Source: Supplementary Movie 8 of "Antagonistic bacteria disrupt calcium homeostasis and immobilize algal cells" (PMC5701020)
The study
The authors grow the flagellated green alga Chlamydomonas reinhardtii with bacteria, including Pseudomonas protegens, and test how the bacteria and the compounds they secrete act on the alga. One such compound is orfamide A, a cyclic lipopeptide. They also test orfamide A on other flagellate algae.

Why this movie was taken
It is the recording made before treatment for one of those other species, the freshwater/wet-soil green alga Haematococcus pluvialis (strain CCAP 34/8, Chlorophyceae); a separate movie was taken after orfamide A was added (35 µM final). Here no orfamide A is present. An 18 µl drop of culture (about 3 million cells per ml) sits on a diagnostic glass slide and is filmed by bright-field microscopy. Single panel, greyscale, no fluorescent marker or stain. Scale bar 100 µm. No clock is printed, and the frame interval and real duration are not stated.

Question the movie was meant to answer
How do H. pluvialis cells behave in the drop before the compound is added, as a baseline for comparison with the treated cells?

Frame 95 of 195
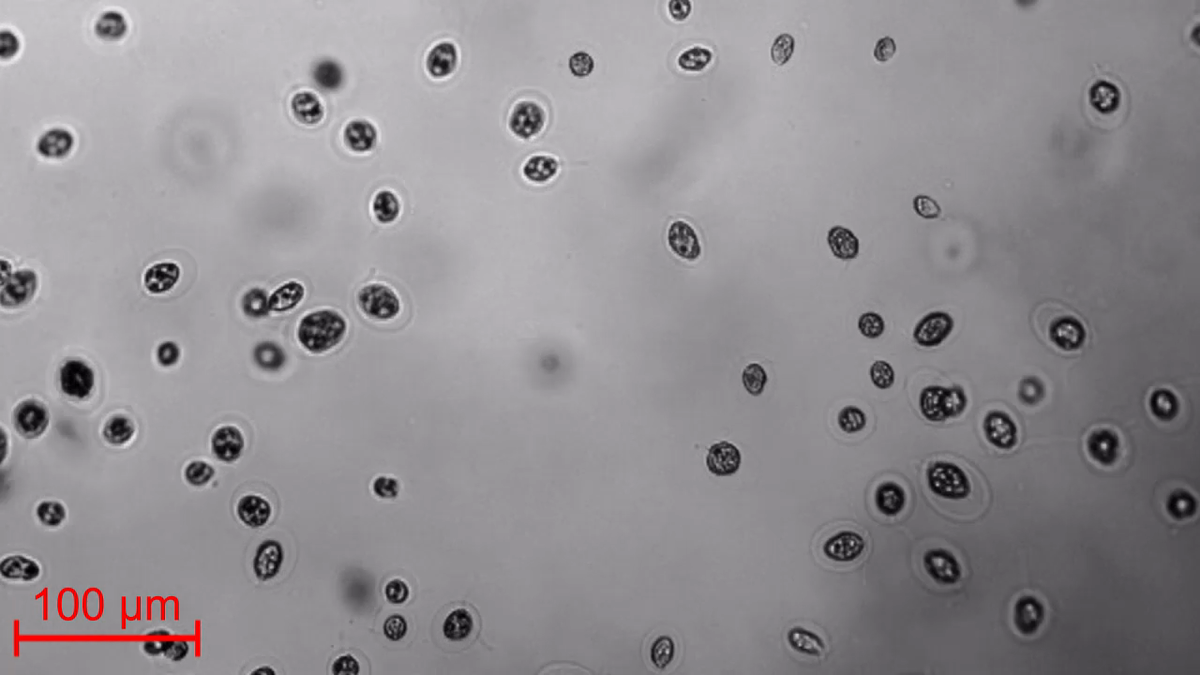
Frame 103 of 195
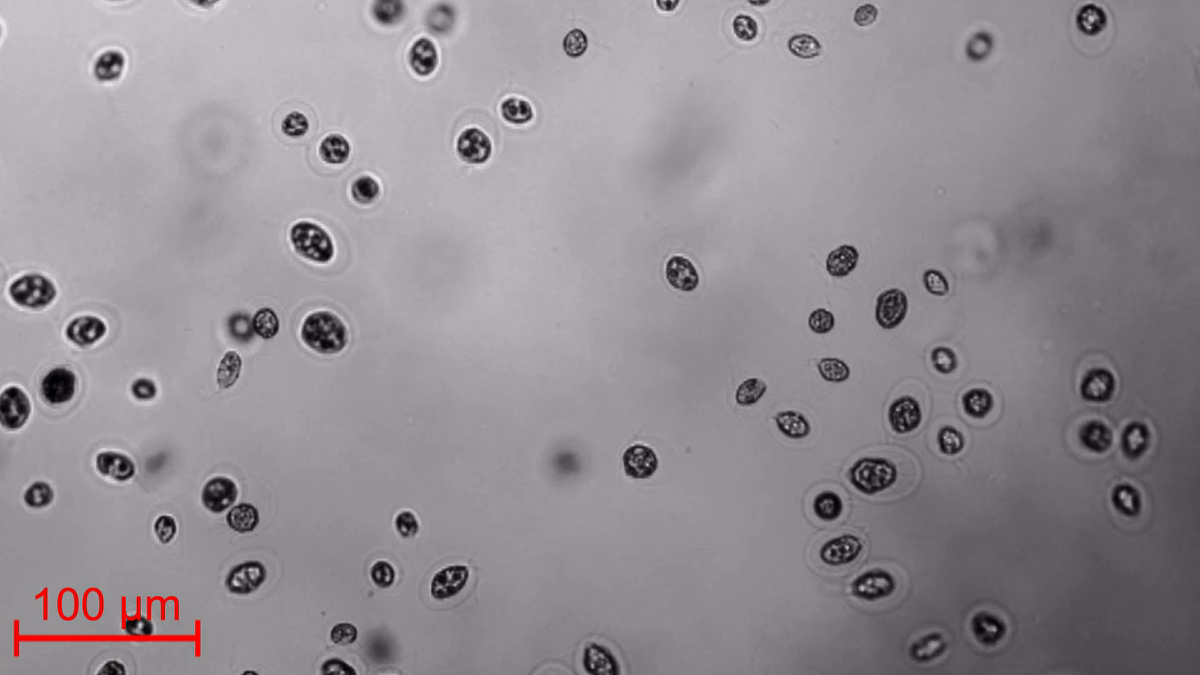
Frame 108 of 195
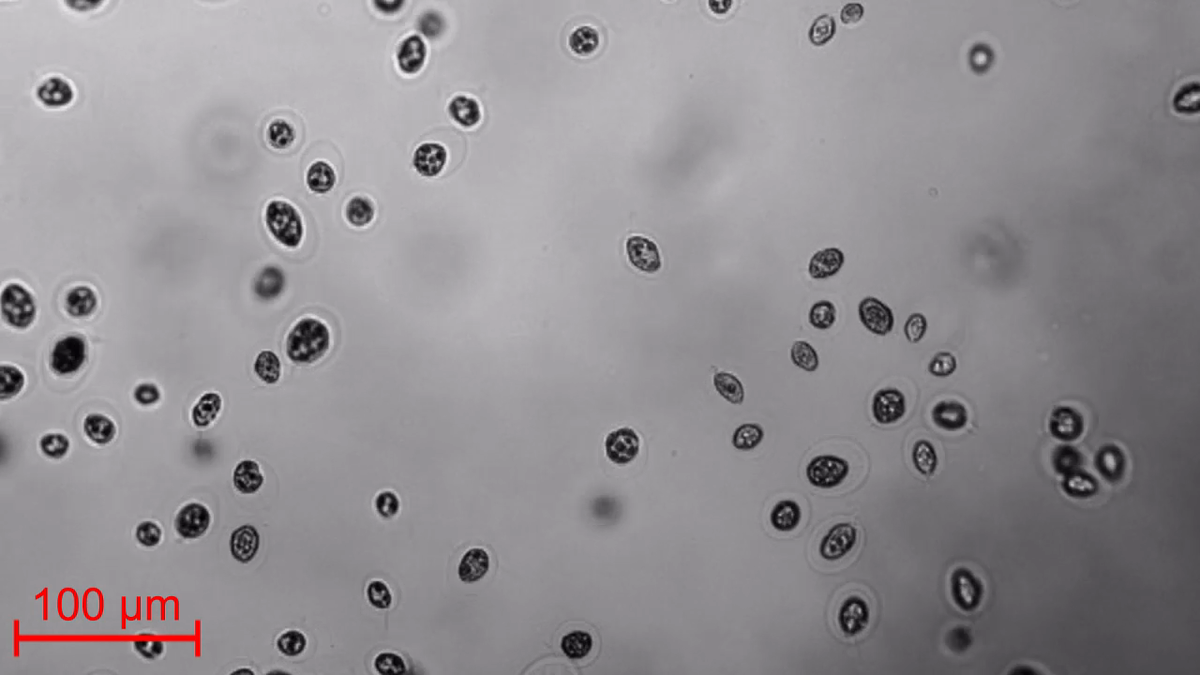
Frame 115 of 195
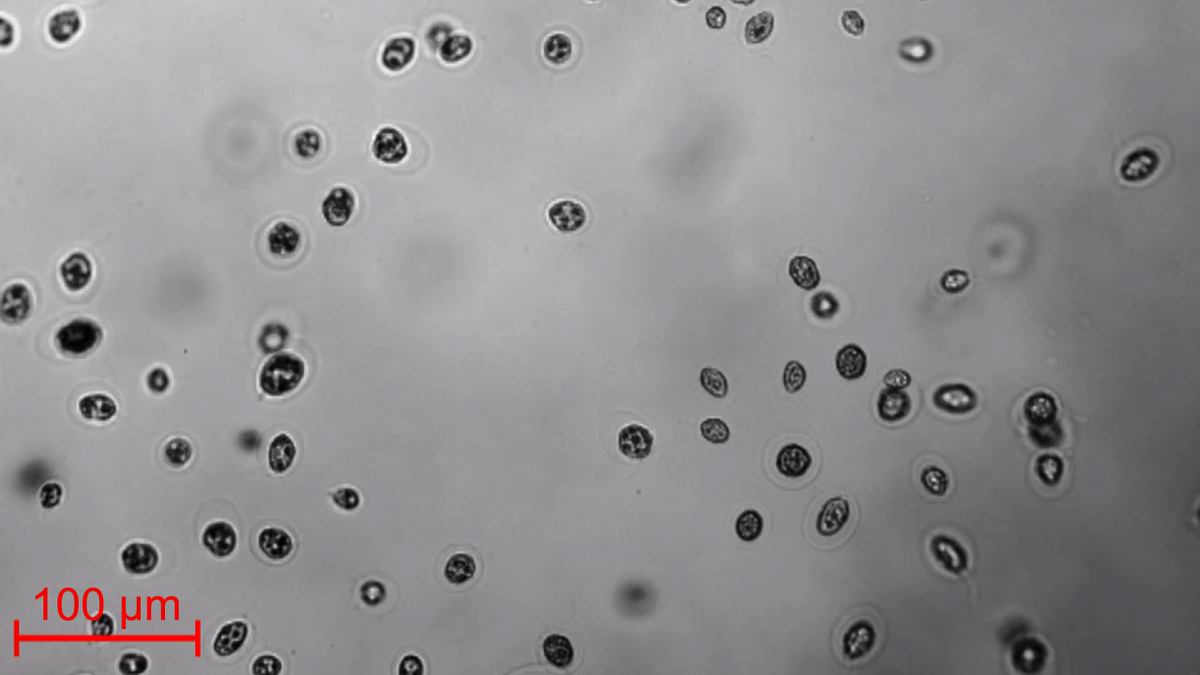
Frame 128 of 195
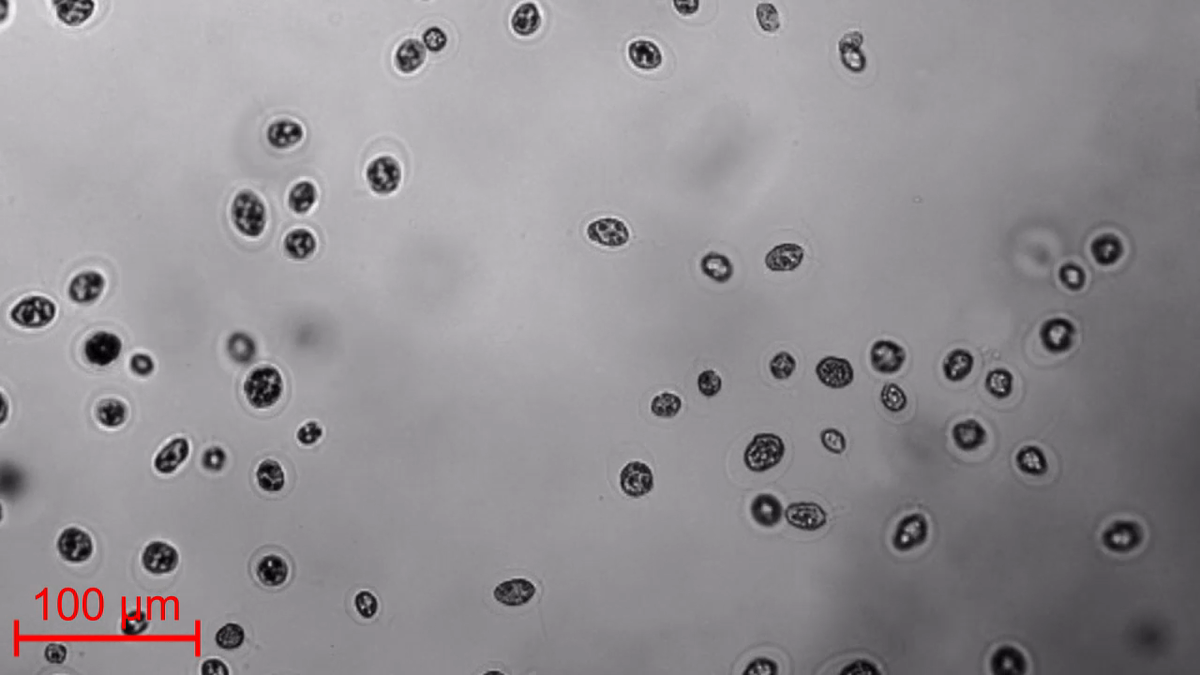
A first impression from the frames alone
An untreated zoospore moves tail first with two parallel threads trailing, a possible spontaneous reverse-swimming episode. Seen: the cell shifts about 20 µm with two fine parallel threads behind it, whereas other cells with visible threads carry them at the leading end. Specks nearer the middle drift less and in another direction. Established: Chlamydomonas flagella can switch from an asymmetric pulling stroke to a symmetric stroke that drives the cell backward, usually after a strong light or mechanical stimulus and with calcium entry. Inference: this Haematococcus cell may reverse without added compound, perhaps after a collision or a change in light. This matters because orfamide A is reported to disturb calcium in Chlamydomonas, so the baseline rate of calcium-type responses should be known. Local flow at the cell's own depth remains a real alternative.

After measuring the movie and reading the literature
A few untreated Haematococcus cells briefly swim backward
In one untreated movie of the green alga Haematococcus pluvialis, five cell tracks move tail first for about 23 to 60 micrometres with the flagellar end trailing, whereas in a random sample the flagellar end led in 21 of 22 scorable episodes and trailed in none.

What is missing comes first. No bead lies beside the target cell, the flagellar beat is not resolved, there is no clock, and the paper has no second untreated Haematococcus movie. Cause and mechanism are therefore untested.

Haematococcus zoospores pull themselves with two flagella at the pointed front. The first reader saw one untreated cell moving with two threads behind. That is real. From frame 105 to 117 it travels 34.9 µm away from the pole bearing two parallel threads, slowing from 3.6 to 2.4 µm/frame and then almost stopping. It turns end-on, moves off briefly with threads ahead, and then turns again. Its speed relative to the median neighbour is 3.0 µm/frame. Against this, neighbours are scattered swimmers and one nearby also rose, though another sank.

Repetition is the stronger evidence. Among 155 extracted episodes of axial motion, five, on five tracks, run tail first, for 23-60 µm and in different directions. The denominator is crude: blurred cells and a scale-bar label are in it. One track (frames 3-30) goes right, backs up 37.5 µm with threads trailing, then goes right again without a U-turn. In another (frames 175-185) neighbours drifted partly the same way, so it is the weakest. I then scored polarity on shuffled, rotated crops without arrows. Of 22 scorable random episodes 21 were forward, one ambiguous, none reverse; all five candidates scored reverse. I had picked those five by eye, so this is a consistency check. The random sample's zero keeps the rate low, up to about 13%.

The trigger is open. The target and two or three others began near a neighbour, one did not, and close neighbours are common in this crowded drop. Brightness did not jump. Neither 'spontaneous' nor 'collision' is established. A calcium-dependent symmetric beat is a reasonable inference from Chlamydomonas, nothing more.

After orfamide A the cells lie still (0.23 µm over 12 frames against 20.3), and flagella are not resolved in the two Chlamydomonas movies, so none of three other movies tests it.

The source paper uses this movie only for loss of motility. Brief unprompted reversals are already described in Chlamydomonas (PMC11621555), and shocks in Pyramimonas (PMC7616082). I found none for Haematococcus in open papers; older closed work may have it. What is new is a species and a rough count, a modest result.

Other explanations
1) Local flow carries a cell whose flagella idle. For: shear exists between depths (out-of-focus debris drifts opposite to the specks), one neighbour rises with the target, neighbours are poor tracers, no bead beside it. Against: other close neighbours move oppositely; five tracks go different ways; motion follows the body axis; ep7 goes back and forth. About 12% for the target, less for all five. 2) Threads are matrix or debris. Against: paired, at the anterior papilla or notch, changing angle each frame, leading in 21 of 22 random scorable episodes. About 3%; in ep72 a dark spot near the cell could be debris, its polarity rests on the notch as well. 3) Push by the cell passing at frames 102-106. For: the fastest steps coincide with closest approach (read from pictures). Against: motion continues about ten frames after, and cells this small do not coast. About 10% as sole cause for the target. 4) Tracking swap, drift or frame artefact: frame-by-frame viewing excludes it for the target and ep7; one duplicated pair (67/68) and uneven cadence exist, and 67/68 falls inside ep72, so its speed per frame is slightly low.

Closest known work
Nearest: PMC11621555 (passages opened): C. reinhardtii switches transiently and spontaneously, with calcium in the medium and no apparent stimulus, to a symmetric waveform that drives it in reverse, then changes direction; CAV2 involved. Same: short reversals among forward swimming. Left as new: only the species and a rough count in one movie; waveform, calcium and trigger are not shown here. PMC7616082 (passages opened): spontaneous and contact-evoked shocks in the octoflagellate Pyramimonas octopus; it says Chlamydomonas and Spermatozopsis escapes last 0.2-1.0 s and need light or mechanical triggers. PMC9032356 (opened by word search): H. pluvialis phototaxis; no match for backward, flagell, swimming or photoshock. PMC6208428 and PMC11296984: listings only. From memory, untested: older closed photobiology papers on Haematococcus may already describe photophobic backward swimming.

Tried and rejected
A ringed cell at (838,540), threads leading its upward motion, is ordinary forward swimming and not the cell meant. Axial sign changes alone (31 of 165 runs) do not give polarity and were not counted. Ep87 and ep143, suspected at thumbnail size, proved forward and ambiguous. The random polarity sample contained no reversal (0 of 22 scorable), so the rate is low and imprecise. Absolute time from Chlamydomonas speed in Movie 2 (median 4.0 µm/frame) dropped: frame rates may differ. Collision as common trigger: not supported for ep7.

